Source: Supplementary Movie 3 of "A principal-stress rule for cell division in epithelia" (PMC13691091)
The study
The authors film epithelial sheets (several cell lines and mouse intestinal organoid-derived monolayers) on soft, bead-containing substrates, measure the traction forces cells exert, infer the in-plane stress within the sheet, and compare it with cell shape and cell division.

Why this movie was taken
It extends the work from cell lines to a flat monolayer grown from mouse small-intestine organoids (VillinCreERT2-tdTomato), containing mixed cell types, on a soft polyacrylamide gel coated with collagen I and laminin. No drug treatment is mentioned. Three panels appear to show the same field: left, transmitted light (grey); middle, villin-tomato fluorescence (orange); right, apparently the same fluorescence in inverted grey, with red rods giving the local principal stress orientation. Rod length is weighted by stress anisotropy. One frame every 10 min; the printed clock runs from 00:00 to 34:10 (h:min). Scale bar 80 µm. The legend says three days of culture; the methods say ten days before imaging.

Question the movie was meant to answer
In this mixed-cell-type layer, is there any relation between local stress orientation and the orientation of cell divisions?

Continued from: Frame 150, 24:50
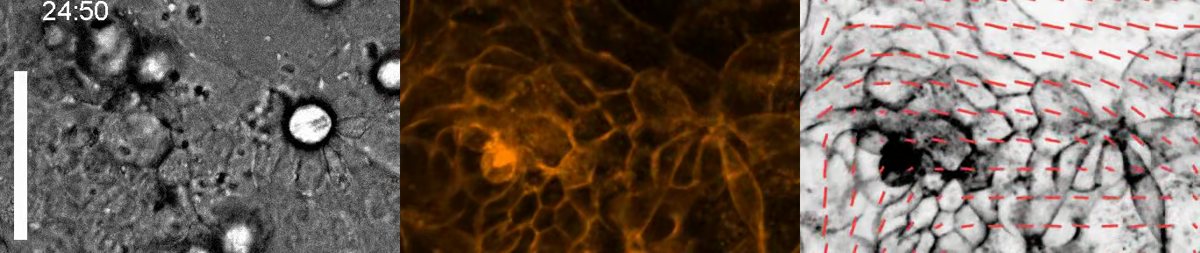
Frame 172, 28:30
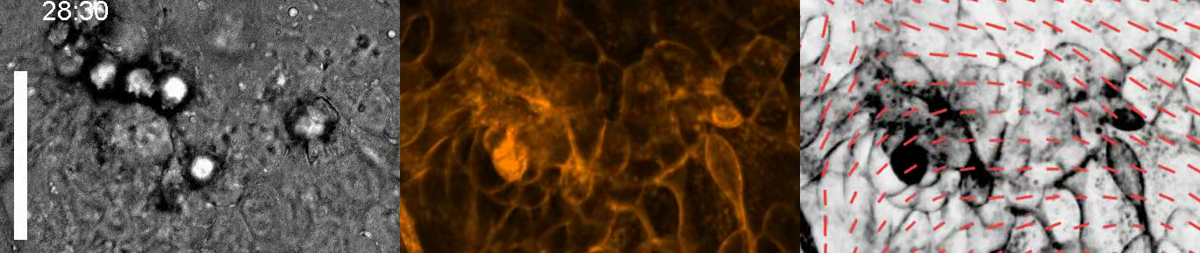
The rosette farther in now looks more like a site of cell removal. Its slender cells thin out from 26:00, and a small villin-tomato oval appears beside the node by 26:40, narrows by 27:50 and is compact and strongly labelled at 28:30, with a refractile body over it. Extrusion or death of one cell fits, though spheres come and go there and a settled fragment could look similar. One spindle-shaped neighbour stays steep throughout, across side-to-side to oblique stress; elongation alone has not led to visible rounding or division.

The core also condenses: it stretches into a column around a weakly labelled hollow by 27:20–27:50, then becomes a smooth ball, probably compacting dying material. Stress there regains anisotropy by 26:00 and ends oblique, so the earlier near-isotropy was temporary; the column stood steeper than this axis.

Below, the small-cell cobblestone gives way to broader outlines from 26:40, through spreading, cell loss or focal change. I see no traceable division.

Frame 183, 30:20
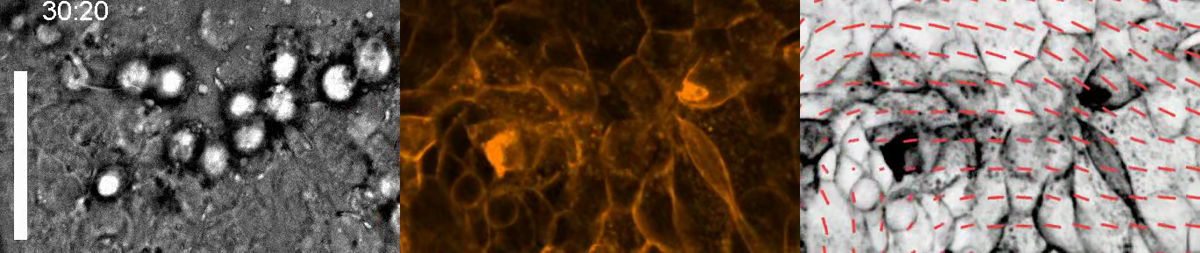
Below the core, a cell divides where stress has almost no preferred axis. A smooth villin-tomato circle about 22 µm across persists from 29:50 to 30:10, as mitotic rounding would produce, and at 30:20 two smaller round cells about 20 µm apart occupy its site with a new border between them. The pair is tilted about 30° from side to side, while the very short rods there are mostly steep, so it can hardly test stress guidance. Chromosomes are unseen, but a mother lasting three frames and two daughters in its place make this one of the firmer cases.

Near the rosette, the dense oval lasts after its overlying refractile body leaves by 28:50, so that body was probably settled material, weakening my case for extrusion. The oval becomes wedge-shaped, then by 30:00–30:20 lies inside or against a rounded compartment with a thick border. Engulfment of a dying cell by a neighbour fits, though overlap in height could look similar. Stress there steepens around 29:10, then relaxes back to oblique; the spindle-shaped neighbour lengthens but still stands steeper.

The core turns from ball to wedge as rounded compartments press beside it. Refractile spheres gather in a chain over intact borders, consistent with shed cells; the bilobed one at 30:00 is not scored.

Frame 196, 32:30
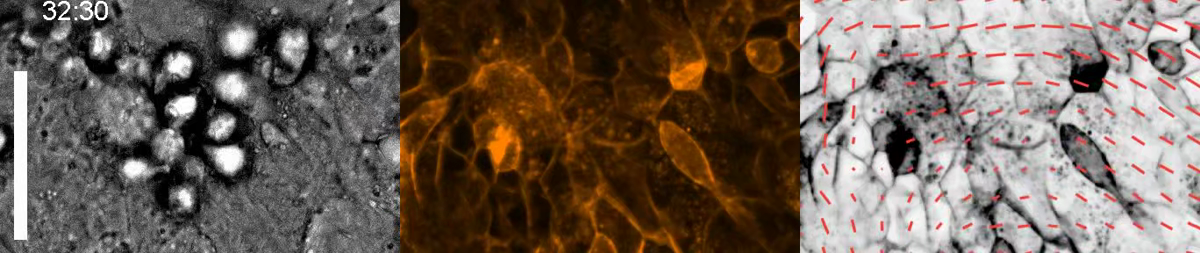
Below the core, the two daughters of 30:20 stay in contact, which supports reading them as a division. They soften from circles into angular neighbours by 30:50–31:00, as respreading cells do, before steep narrow outlines crowd the site. Anisotropy stays low there.

The spindle-shaped neighbour of the rosette changes only slightly. From 31:00 its tapered ends draw in and its body broadens from about 11 to 13 µm by 32:00–32:30, with more villin-tomato over it, but it was about as wide at 28:30 and remains a spindle with a tail. Early mitotic entry is therefore not indicated; a small change in height or adhesion would be enough. It still stands steeper than the local oblique stress, now by only about 20–25°, because the cell has leaned over and the stress has tilted towards it.

The dense signal beside it, cup-like until 31:20, condenses into one compact polygonal body, so a single shrinking cell now fits as well as engulfment.

Around the core, a speckled dome spreads from 31:50, matched by a granular mass in transmitted light, probably dying or piled-up epithelium. Refractile spheres multiply and cluster over intact borders, consistent with continued shedding or drift.

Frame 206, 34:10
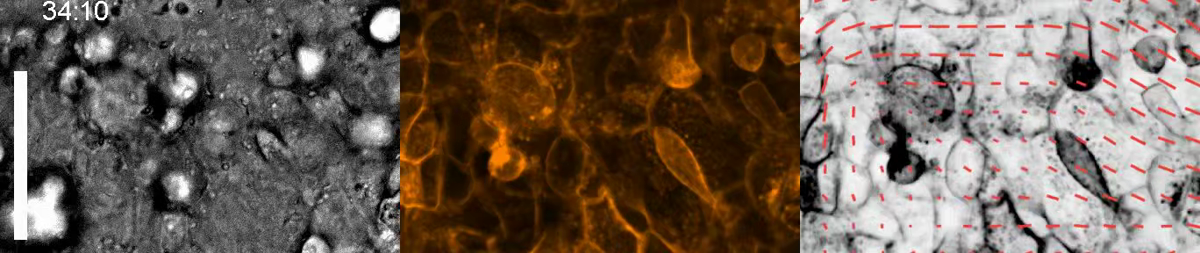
The rosette's spindle-shaped neighbour keeps its form to the end. Its villin-tomato outline stays about 12–13 µm wide, with tapered ends and no furrow or daughter pair by 34:10, so neither rounding nor division follows from its long elongation. It still stands steeper than the oblique stress around it, by about 25°. Its strong, even labelling sets it apart from its neighbours and could mark a different cell type, but villin-tomato alone cannot show that.

The dense body beside it stretches steeply from 32:50 into a flask with a long stalk, so it remains attached or is being drawn out rather than simply shrinking; partial extrusion is possible. The speckled dome gathers into a rounded mass about 35 µm across, granular in transmitted light, while the core below compacts around a hollow, probably dying epithelium. Rods shorten around them but lengthen side to side above.

Refractile spheres disperse over intact borders, consistent with shed cells. I see no traceable division in this interval. The earlier ones, some along the stress, some across it and some between, give no sign of a shared rule.

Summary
The organoid-derived epithelium behaves as a contractile sheet that keeps repacking, dividing, shedding material and redistributing its pull. At 00:00 slender cells fan out from a dense, probably piled-up cluster under mostly steep stress. The stress axis then turns repeatedly, sometimes within an hour, probably as contractile patches compete: it is oblique across much of the sheet at 05:50, gently tilted farther in by 14:00, and more uniformly side-to-side by 21:40. Cell shape follows inconsistently, and sometimes stress comes to match existing shape. Near the cluster, an arch collapses around 09:00, a whorl forms by 11:30 and partly collapses at 15:20, leaving a dense core, probably of dying material. A free margin comes into view by 13:30, retracts about 20 µm between 14:00 and 14:50, then stalls. At least a dozen cells round up and are split by a new border within ten to twenty minutes, with a burst between 16:40 and 19:10. Refractile bodies, probably shed cells, multiply late. At 34:10 a speckled rounded mass, a compact core and a stalked dense body persist, while rods near the core are short.

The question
This movie shows no consistent relation between stress and division. Of twelve probable divisions where the rods are long enough to read, three daughter pairs lie within 30° of the local stress, four between 30° and 60°, and five beyond 60°; the mean, 48°, is close to the 45° expected by chance. The pairs at 03:50 and 19:10 lie within about 10° of the stress, while those at 06:00, 06:10 and 10:10 lie about 80° from it. Three more, at 01:20, 04:30 and 30:20, fall where stress is turning or nearly isotropic. Prior shape does not settle it either: the cells of 03:40, 05:50 and 17:30 divide along their earlier long axis, those of 06:00 and 10:00 do not. In stretched frog tissue, division is best predicted by a junction-based shape axis that follows local cell stress rather than tissue-level stress (PMC6381790). Chromosomes are unseen, cell sliding could mimic some cases and the sample is small, so a strict alignment rule looks unlikely but a weak bias remains possible.

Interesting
1. Stress often turns without cells realigning: several steep cells still lie across it at 14:00 and 21:40. Elongation may be held by adhesions, cortex or crowding. Fairly sure of the mismatch, not the cause; stress near the free margin and field edge may also be biased. Test: segment and track cells, calculate the shape–stress lag, then locally inhibit or activate contractility.

2. Two kinds of rounding occur. Outlines of about 20–29 µm often split into two, as dividing cells do, while larger ones swell and collapse, including one at least 45 µm wide at 13:10 that folds by 13:30. Pumped fluid could inflate blisters that intermittently unload the gel. Moderately sure; focus shifts could contribute. Test: confocal stacks with nuclear and fluid dyes, and ion-transport inhibitors while measuring traction.

3. Neighbouring cells divide in quick succession, two at 16:40–17:10 and two at 18:00–19:10, at different angles to the stress. They could be sister or lineage-related cells in step, or respond to a shared release of crowding. Low confidence from two cases. Test: lineage and cell-cycle reporters with simultaneous traction maps.

